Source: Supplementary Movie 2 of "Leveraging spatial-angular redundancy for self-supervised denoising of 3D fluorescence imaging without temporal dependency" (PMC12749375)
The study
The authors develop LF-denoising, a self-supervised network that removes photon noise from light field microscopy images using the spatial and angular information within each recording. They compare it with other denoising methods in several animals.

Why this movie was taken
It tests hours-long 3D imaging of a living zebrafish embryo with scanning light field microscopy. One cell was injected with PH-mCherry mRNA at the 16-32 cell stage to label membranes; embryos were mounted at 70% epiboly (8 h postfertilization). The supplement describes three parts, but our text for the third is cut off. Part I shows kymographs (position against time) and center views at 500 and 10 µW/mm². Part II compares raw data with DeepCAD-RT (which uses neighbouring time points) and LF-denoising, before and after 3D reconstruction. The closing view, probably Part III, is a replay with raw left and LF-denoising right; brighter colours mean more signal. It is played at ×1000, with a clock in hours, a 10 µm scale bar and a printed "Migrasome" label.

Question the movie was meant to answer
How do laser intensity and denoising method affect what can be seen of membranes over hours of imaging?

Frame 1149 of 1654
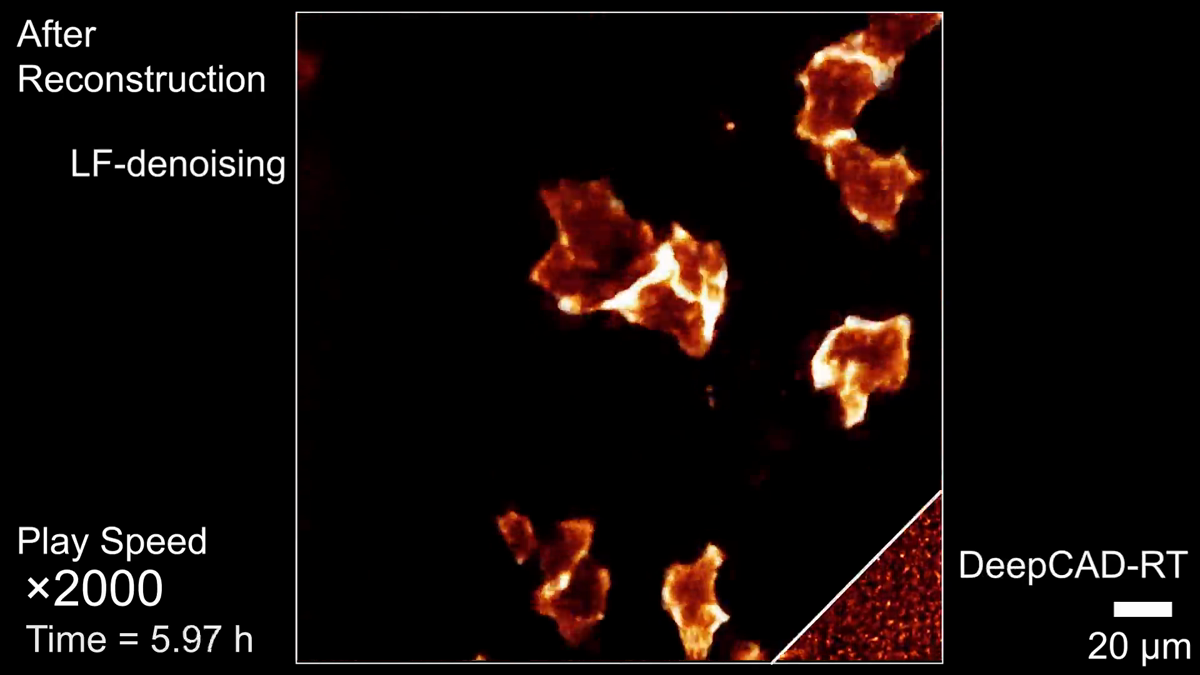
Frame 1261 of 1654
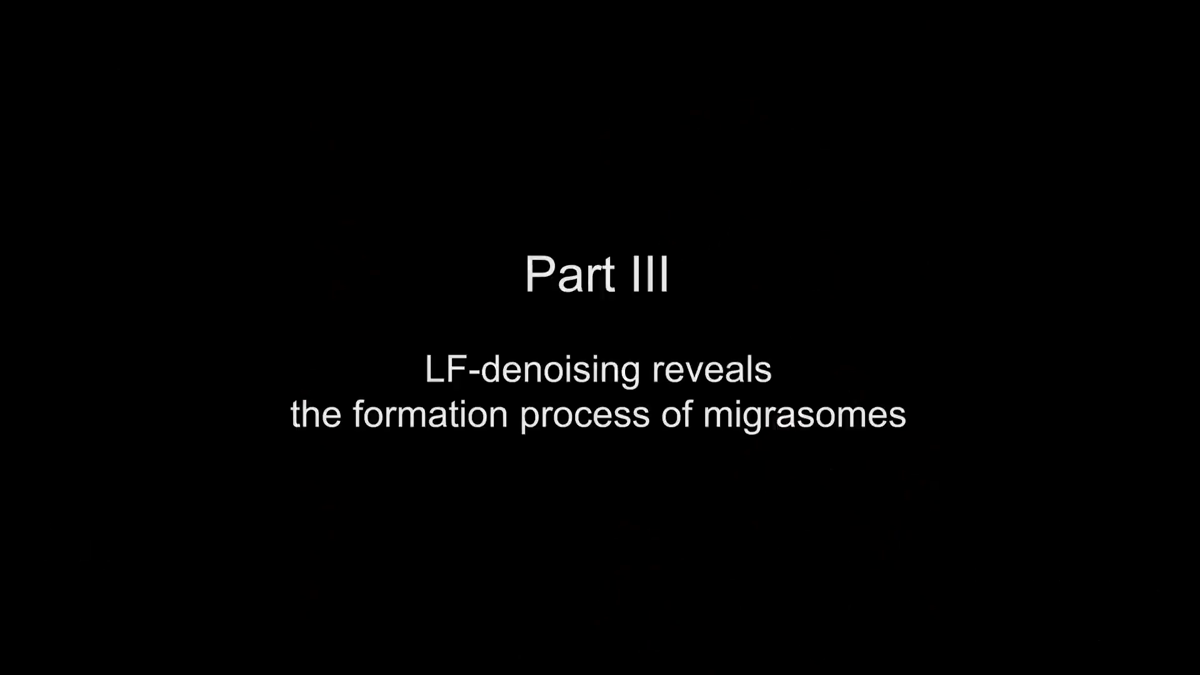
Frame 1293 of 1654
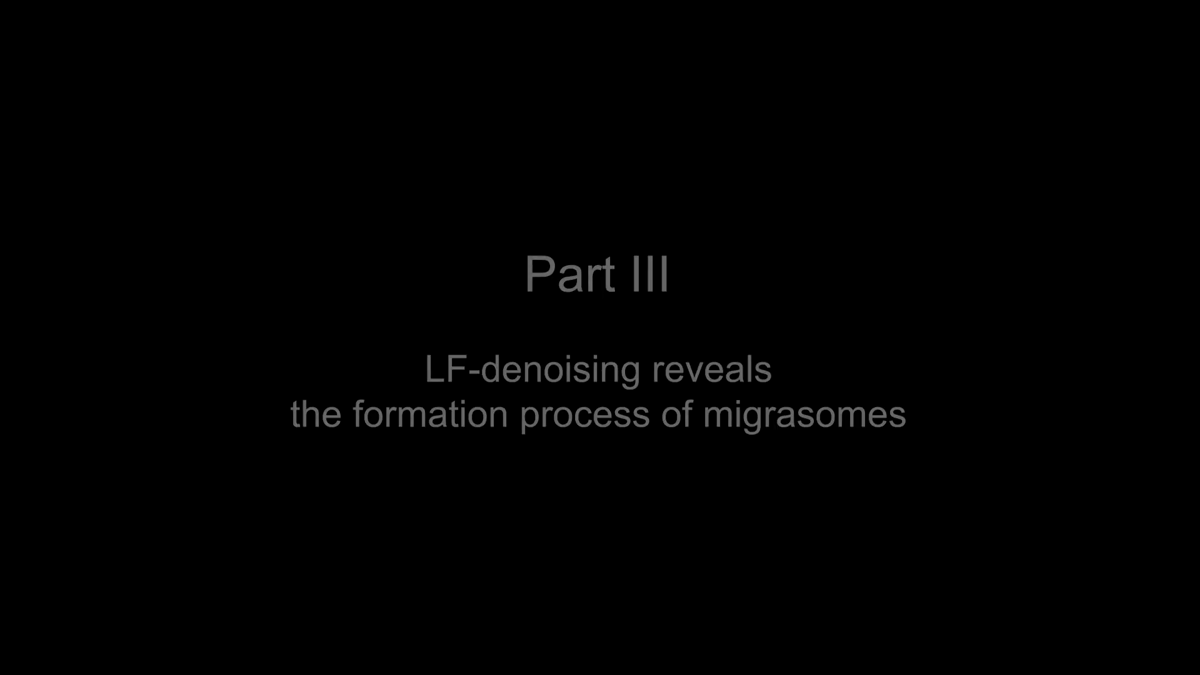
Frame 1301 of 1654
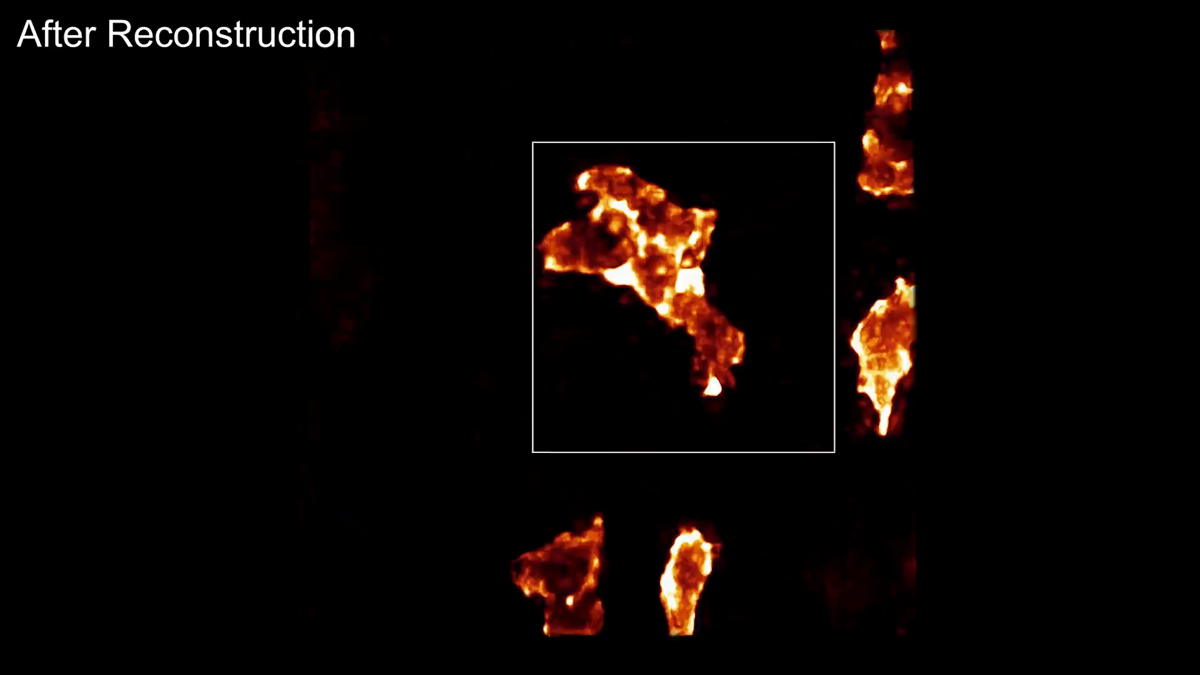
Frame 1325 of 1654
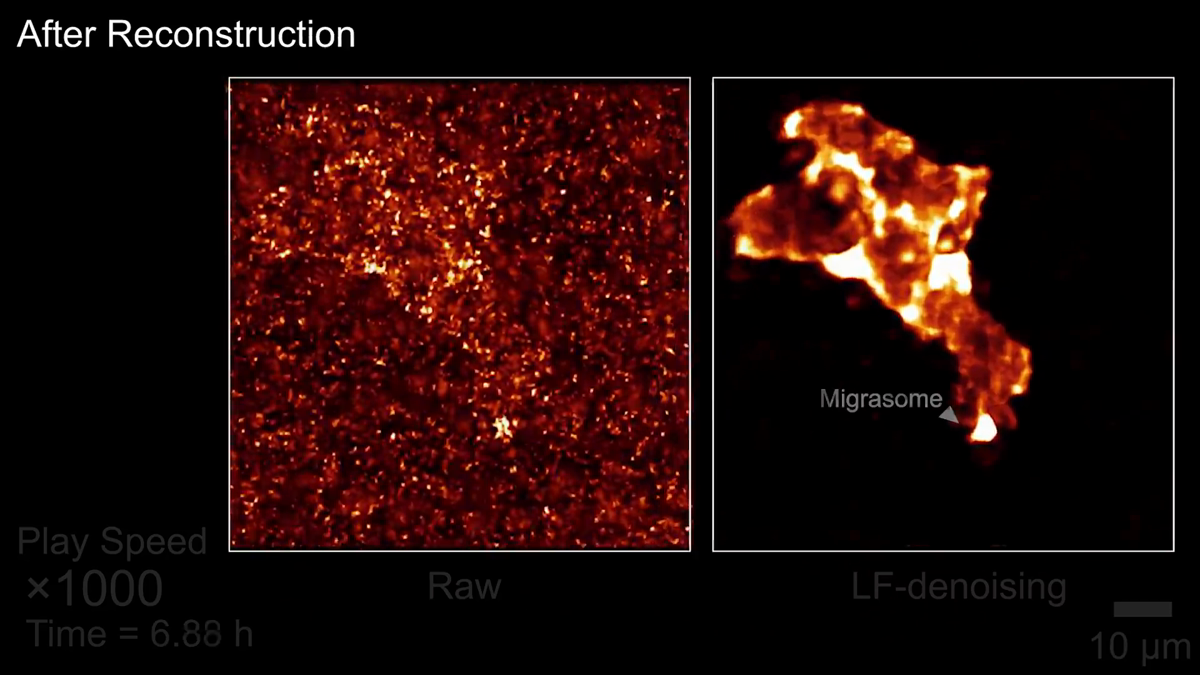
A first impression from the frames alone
A faint dot may lie at the knob's future site about an hour before the knob is called a migrasome. At 5.53 h a very dim speck lies just off the tapered lower tip of the central group. At 5.97 h the tip has withdrawn, and a faint single or double dot lies roughly 10-15 µm beyond it. By 6.72 h the group's outlying cell has extended back toward that region and ends in the bright knob, within several micrometres of where the dot had been. If these are one object, the knob began as earlier shed membrane or debris that the cell touched or rejoined, and the labelled event would be a second detachment. If they are separate, the same group may have shed twice, the first time weakly. The notes and background describe neither. The dots are near the detection limit and their link to the knob is inferred.

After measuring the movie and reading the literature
Faint dot precedes the labelled knob, probably separate
In one living fish embryo, a faint dot lay beside a cell tip for about 45 minutes and faded from view while still about 15 micrometres away, before that same tip grew the knob called a migrasome, so the two are probably separate objects.

Two tests that would settle this could not be run: raw signal at the dot over time, and its depth. Everything below rests on one event in one denoised projection.

Labelled cells in this gastrula move in clusters, and one cluster later sheds a bright body the authors call a migrasome. The first reader saw a faint dot near that place an hour earlier and asked whether the knob began as the dot.

The dot is present in the denoised view. It is clear in 9 of 11 decoded frames from 5.53 to 6.28 h, with at most 0.7% of control windows as bright; it is very weak at 5.75 h, absent at 5.60 h, and double at 5.97 h. First seen 4.7 µm from the lower tip, it is later 12-17 µm away as the tip retracts. Its nearly constant x is not a favoured column (2 of 128 specks, 2.0 expected). The source's Fig. 4c at 5.54 h shows it unlabelled, with a short stub towards the tip, but without a distinct raw spot. An artefact is therefore unlikely, not excluded. The later knob is clear in raw.

The proposed link is not supported. At 6.28 h the tip carries a bright spot while the dot lies outside, 22 µm away. Coexistence is secure in this one frame and probable by eye in the two before it. The dot then disappears with the cell edge still about 14 µm off, while the tip spot is followed in 8 of 8 decoded steps towards the knob. Against this reading, the spot is only a ridge before 6.28 h, the tip is saturated, and it later comes within 6.1 µm of the dot's last position. I put separate objects at about 0.85.

The dot's origin is untested. Shedding by the retracting tip fits the starting distance and the stub, but detachment was never watched because the site was behind the noisy comparison half. Debris is a real rival: a speck of similar brightness, 23-28 µm from any cell, has a similar lifetime, although it does not move with the dot. Two specks linked as one is also possible.

Swellings that either dissipate or mature are described on retraction fibres of cultured cells, and a review reports many migrasomes in zebrafish embryos. What is left is one example of a weak dot before a strong knob at the same cluster, unmentioned in the text passages read. Supplementary Fig. 10, cited beside Fig. 4, shows a resolution target and adds nothing here. Interest is low.

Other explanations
1. Unrelated extracellular debris, about 0.3. For: a speck 23-28 µm from any labelled cell has similar brightness, also blinks, and is last seen at 6.20 h. Against: it does not move with the dot (net y about -7 px against +28 px from 5.53 to 6.20 h), so there is no shared drift, and the stub in Fig. 4c points to the tip.
2. Reconstruction or denoising artefact, about 0.12. For: no raw signal demonstrated, absent at 5.60 h, doubled at 5.97 h. Against: 9 of 11 frames, at most 0.7% of control windows as bright, no column preference; the text says denoising has no temporal dependence.
3. The dot rejoined the cell and became or seeded the knob, about 0.05-0.08. For: later approach to 6.1 µm, and saturation would hide a small merger. Against: dot lost at about 14 µm and at most about one third of the knob's displayed signal.
4. The dot moved out of the imaged depth: possible, untested, compatible with the best explanation and rival 1.
5. More than one speck was linked as one dot: possible, since two spots are seen at 5.97 h.

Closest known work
Nearest: PMC9950420 (opened in part): migrasomes begin as local swellings on retraction fibres; some are stabilised by tetraspanin 4 and grow, others dissipate. Same: small faint puncta and large stable bodies on withdrawing cells. Differs: cultured cells, swellings on fibres, no free dot preceding a knob at one tip. Left as new: only this single embryo example, with the dot's origin unproven.
PMC10165304 (opened in part): review reporting many migrasomes and retraction fibres in zebrafish embryos (citing Jiang 2019, not opened).
PMC10585809 (opened in part): macrophage filopodia shed tip vesicles; different cells.
PMC11994454 (opened in part): migrasomes in mouse spleen by a related microscope.
PMC12749375 (source, opened in part): Fig. 4c contains the speck without comment.

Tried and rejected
Raw counts at the dot through registration of Part I to Part II: one script bug and no reliable optimum. Shared drift of dot and far speck: not found. Column-locked artefact: not found. My earlier statement that a bright lobe could be followed from 6.05 h was too strong: before 6.28 h it is a ridge and the brightest point jumps. Before-reconstruction zoom was not usable for this site. DeepCAD-RT frames before 5.46 h are too noisy to count as absence. The knob finder in a check chose a wrong object in several frames (y 302-316), so its mean is not used.

